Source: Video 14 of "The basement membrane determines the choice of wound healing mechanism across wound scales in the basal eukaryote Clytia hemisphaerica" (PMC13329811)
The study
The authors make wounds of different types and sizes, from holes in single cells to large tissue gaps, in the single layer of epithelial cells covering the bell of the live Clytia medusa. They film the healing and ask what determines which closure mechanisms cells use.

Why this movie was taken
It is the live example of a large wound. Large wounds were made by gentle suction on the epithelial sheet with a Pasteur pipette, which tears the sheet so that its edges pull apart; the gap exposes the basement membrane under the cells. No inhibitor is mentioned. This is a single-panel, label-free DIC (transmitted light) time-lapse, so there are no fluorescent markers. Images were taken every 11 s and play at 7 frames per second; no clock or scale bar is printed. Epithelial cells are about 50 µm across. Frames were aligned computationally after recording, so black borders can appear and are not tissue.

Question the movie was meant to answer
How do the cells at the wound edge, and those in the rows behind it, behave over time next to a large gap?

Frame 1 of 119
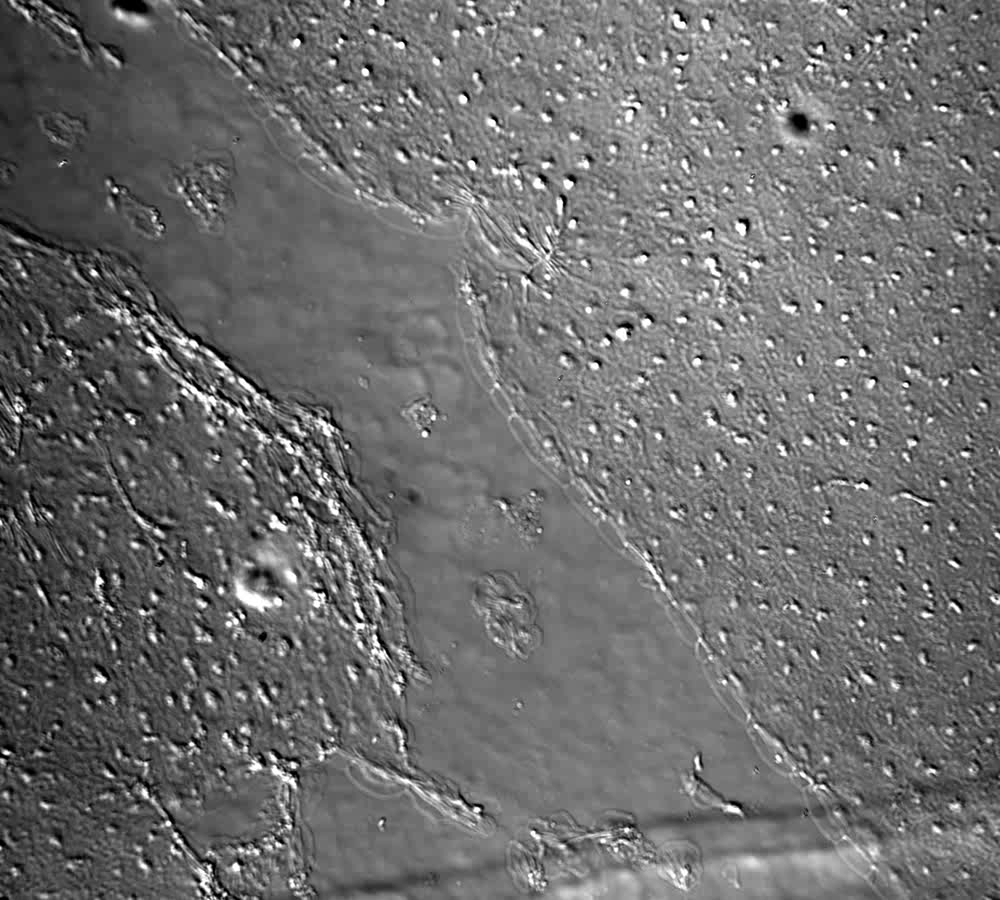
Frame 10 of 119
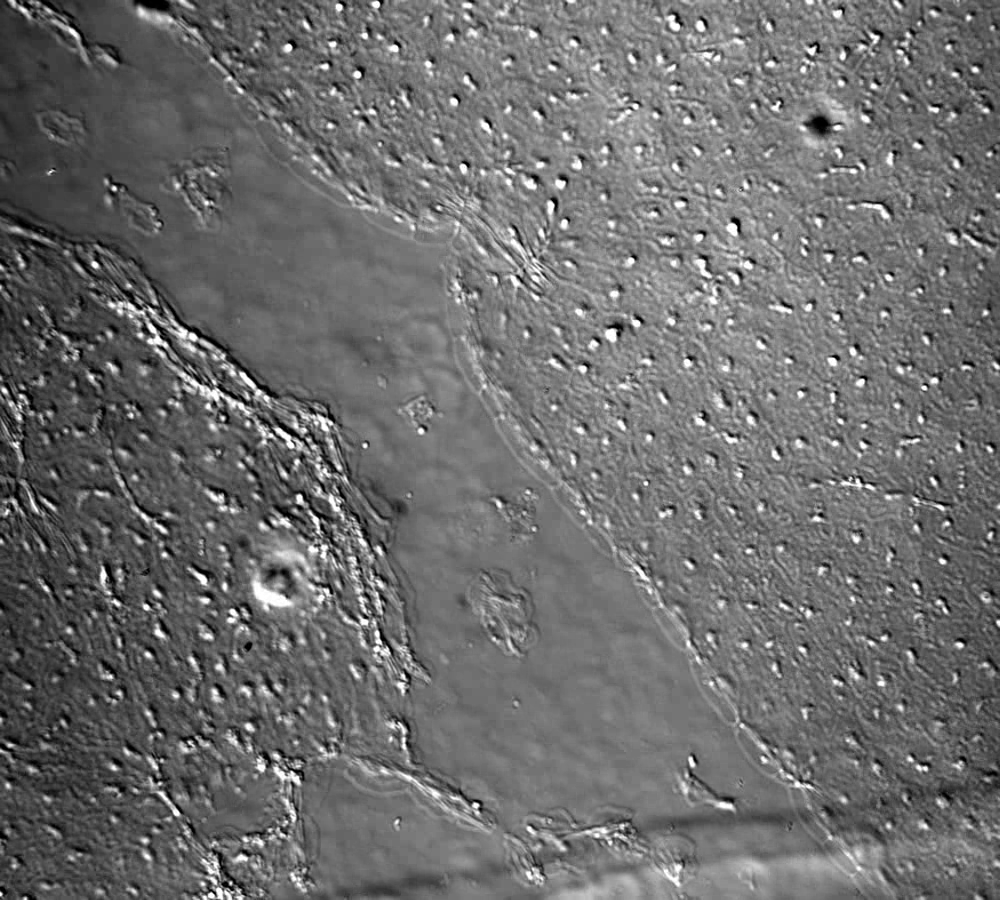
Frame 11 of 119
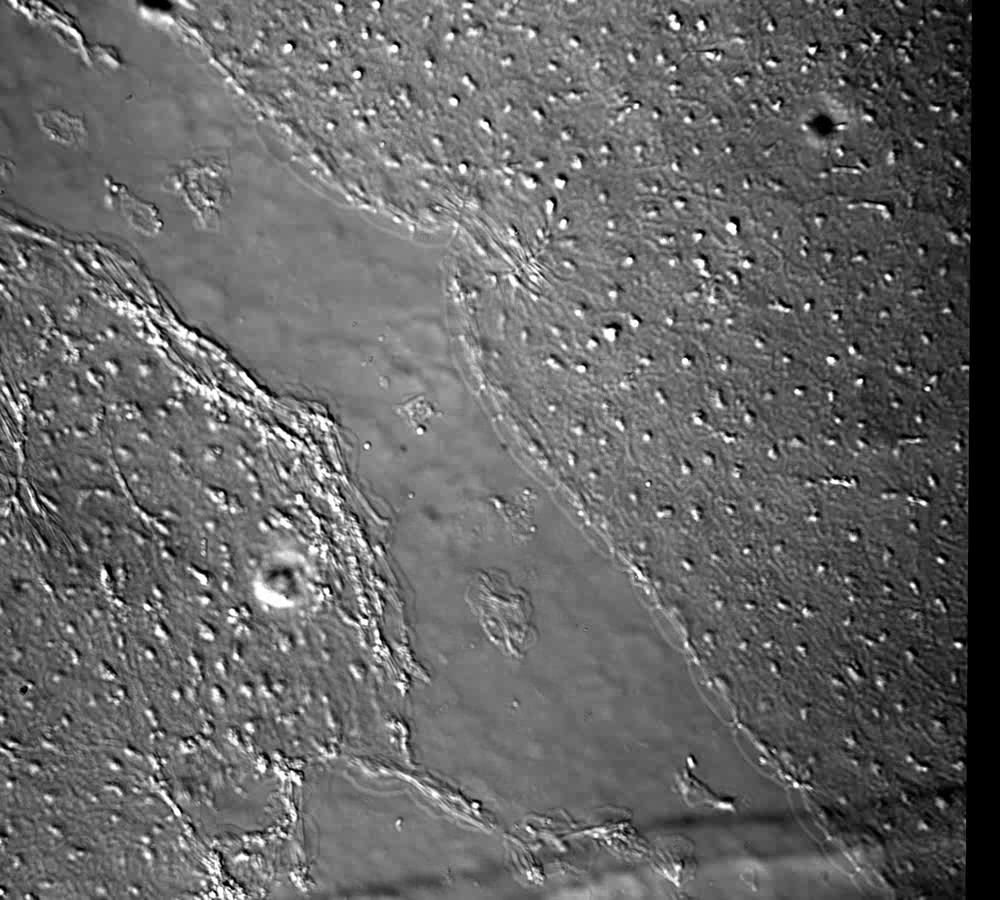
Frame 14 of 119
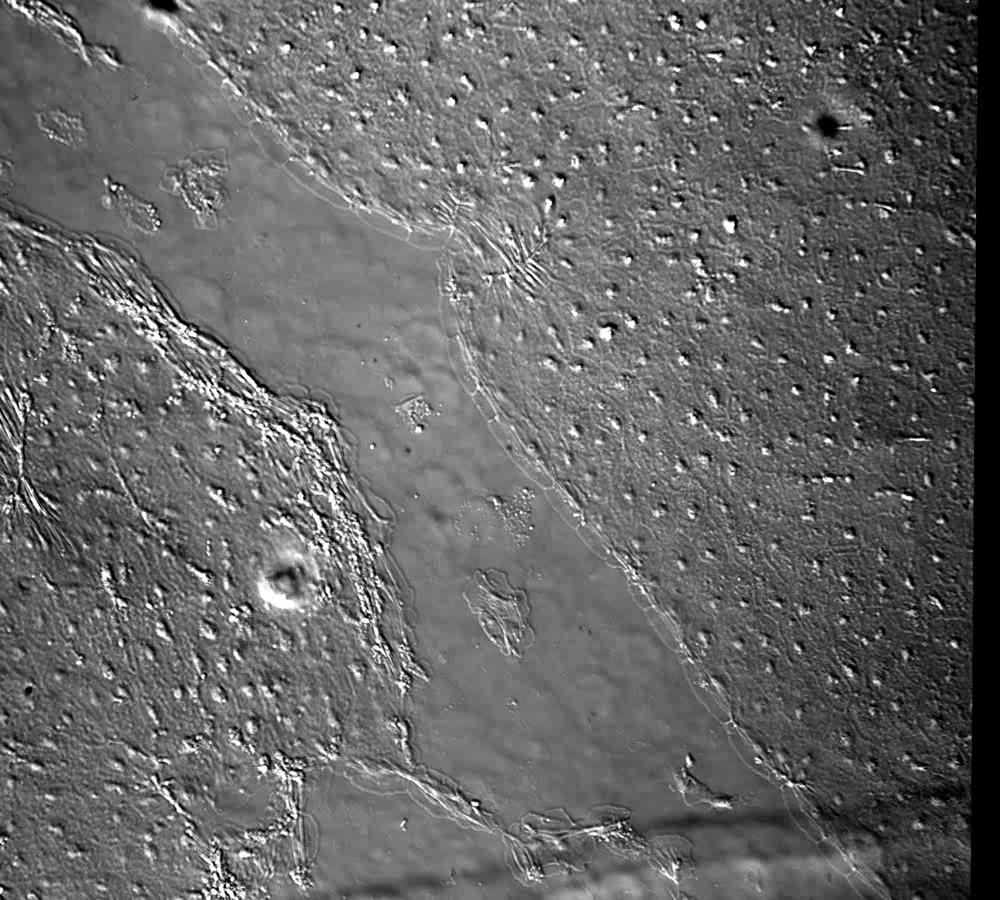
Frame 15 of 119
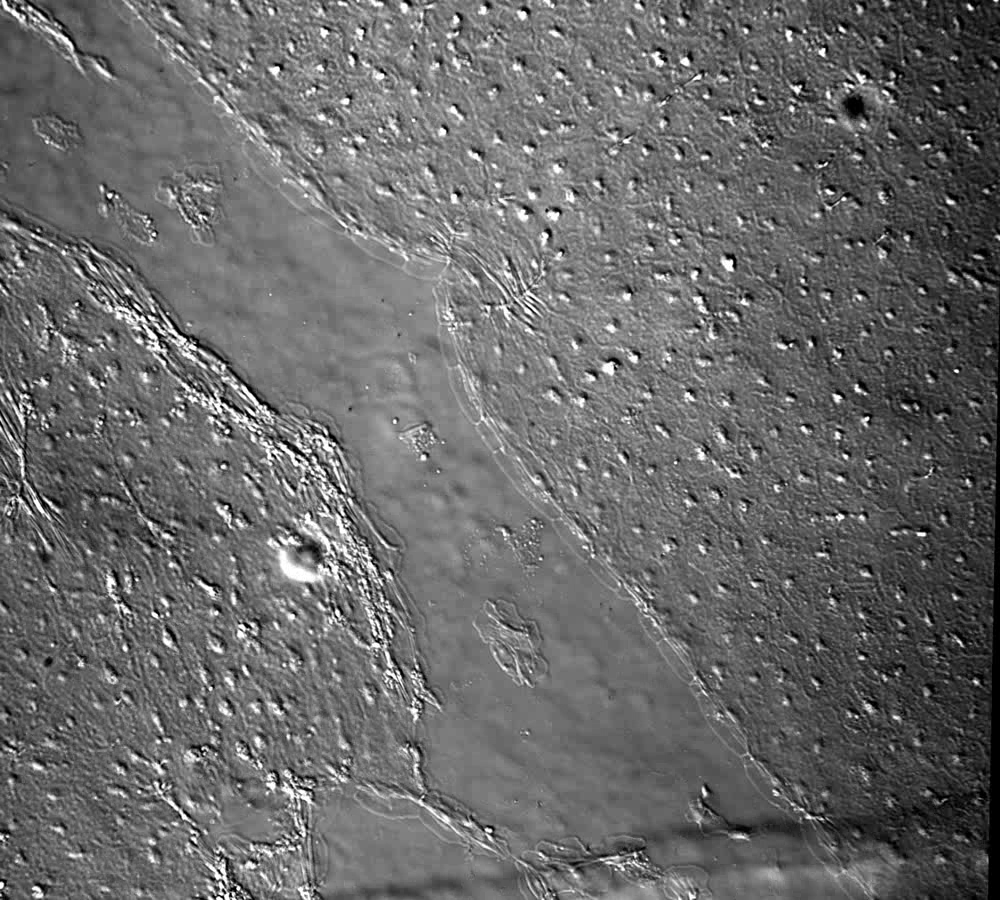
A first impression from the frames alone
Movement spreads many rows deep from the first minutes and falls off with depth, without neighbour exchange. Refractile spots about six rows back already move toward the gap within the first 100 s and end about one cell width displaced, against two to two and a half at the front. Neighbours keep their order. Waiting for traction to propagate row by row would predict a visible delay, and none is resolved. The depth of the response also differs along the edge, being shallower on one side of the notch. Either tension passes almost at once through intact junctions or many rows begin to crawl together.

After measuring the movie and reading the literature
Deep cell rows drift early beside large wound
Beside a large jellyfish wound, cells about six rows back already drift toward the gap in the first 100 seconds of filming without changing neighbours, but this may be the whole sheet or bell shifting, and on the one edge where it was timed the stretching near the wound reached the second band of rows minutes after the first.

The reader asked whether cells far behind a large wound move at once or wait to be pulled. Two limits come first. The basement membrane under the sheets cannot be seen, so bell strain there could not be subtracted, and filming starts at an unknown time after wounding. The reader's decisive test, cutting junctions, cannot be done on a movie.

I tracked the refractile spots against debris islands on the exposed membrane, because registration jumps and the bell shears by 2-4% in places. By 99 s the front has advanced 8.4 px and rows about six to seven back 6 px, some 0.15 cell widths. A similarity reference keeps 5 px at 99 s but removes deep movement at 33 s. By frame 111 the front has moved 1.6-1.7 cell widths, less than the reader's 2-2.5, and rows about six back 1.0-1.1. Of 491 neighbour links, 91% survive, and none of 273 close pairs separates. Response is shallower above the notch, without an error estimate.

The inference that nothing passes row by row does not follow. Displacement includes motion of the whole sheet or bell. Stretch between rows does not need that reference. The band 40-100 px from the edge reaches half its stretch at 6.6 min, the next at 10.3 min, in that order in all 400 bootstraps. But the third band cannot be timed, and the deepest, 210-380 px, stretches mildly and early, which an inward wave alone would not give and bell strain would.

The deep drift may be of another kind. The opposite sheet also approaches the gap, its deep cells more than its front. In the other large-wound movie, deep rows converge as much as margins, with no progressive stretch on either edge. So early deep movement repeats in 1 of 1 further movie, while staggered stretch appears on 1 of 3 edges timed. Gap debris shows almost no normal strain in the first 154 s, which speaks against simple shrinkage of the gap membrane. Sheet sliding, bell change, joint crawling and fast tension all remain possible.

The authors infer row-by-row pulling from fixed actin, about 5 rows at 30 min, and do not plot movement by row. Multi-row movement without rearrangement was reported in Clytia in 2017, from nuclei tracked against a mesoglea mark. The finding is therefore largely known. What remains is a timing lead from one edge of one animal, of a kind described in cultured sheets (abstracts). Marks in the mesoglea under the deep rows and filming from the moment of wounding would test it.

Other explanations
1) Bell deformation or drift accounts for the deep component (about 45%; overlaps the best reading). For: left sheet moves more with depth, S15 block-like convergence, 2-4% shear twitches, early stretch at 210-380 px. Against: near-zero normal strain among gap islands in the first 154 s. Not tested beneath the sheets.
2) Near-instant tension transfer through intact junctions (about 20%). For: early deep motion, no neighbour exchange. Against: staggered stretch on one edge; no gradient in S15. A wave that passed before frame 1 cannot be excluded. Not tested by cutting.
3) Many rows begin to crawl together (about 20%). For: deep rows move while the material between is hardly stretched. Against: submarginal actin in the paper is not significantly changed at 15 min. Protrusions cannot be scored at this magnification.
4) Passive slide back after retraction (about 10%). Not tested.
5) Pure registration or tracking artefact (under 5%). Against: the two sheets move in opposite directions relative to debris with high match scores.
6) The staggered stretch is itself a chance or local-shape effect (about 35%). For: one edge, next to a notch and debris, not in S15, deeper bands out of order. Against: all 400 bootstraps, both sides of the notch in point estimate.

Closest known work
Nearest, opened in passages: PMC5735930 (Kamran 2017), same species. Nuclei tracked in a 16 min movie against a stationary mesoglea imperfection; cells several tiers behind the margin migrate, 'smooth and coordinated with no jostling or rearrangement'. It already reports the multi-row movement and lack of exchange. Left as new: only early timing by depth and the order of stretch in two bands on one edge, neither given in the passages read. PMC13329811 (source, opened): row-by-row spread of actin, not of movement. PMC10620158 (passages opened): actin accumulation 3-4 cells back after small wounds and extracellular ATP as signal; not movement. Abstracts only: PMC4109844, PMC5990758, PMC7235313, backward-propagating waves of coordination, velocity or polarity in monolayers or models. Abstract only: PMC6110746, followers with raised traction before leaders appear.

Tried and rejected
First tracker returned no output, probably a time-out. A second lost points because saturated black pixels were masked; fixed in a check. Gap spots as BM reference: rejected for residuals of 3-10 px; note that they gave a deep displacement near zero at 99 s. Affine BM extrapolation after frame 34: rejected, residuals rise to 8 px and the apparent 10-24% BM compression cannot be separated from islands being pushed. If that compression were real, late deep movement would be bell or BM strain. S15 gap texture as strain gauge: rejected, it gives -32% at frame 13 against -22% for total convergence, so patches are dragged by margins; BM shrinkage in S15 is therefore not excluded. Timing of stretch beyond about 160 px: not resolved.

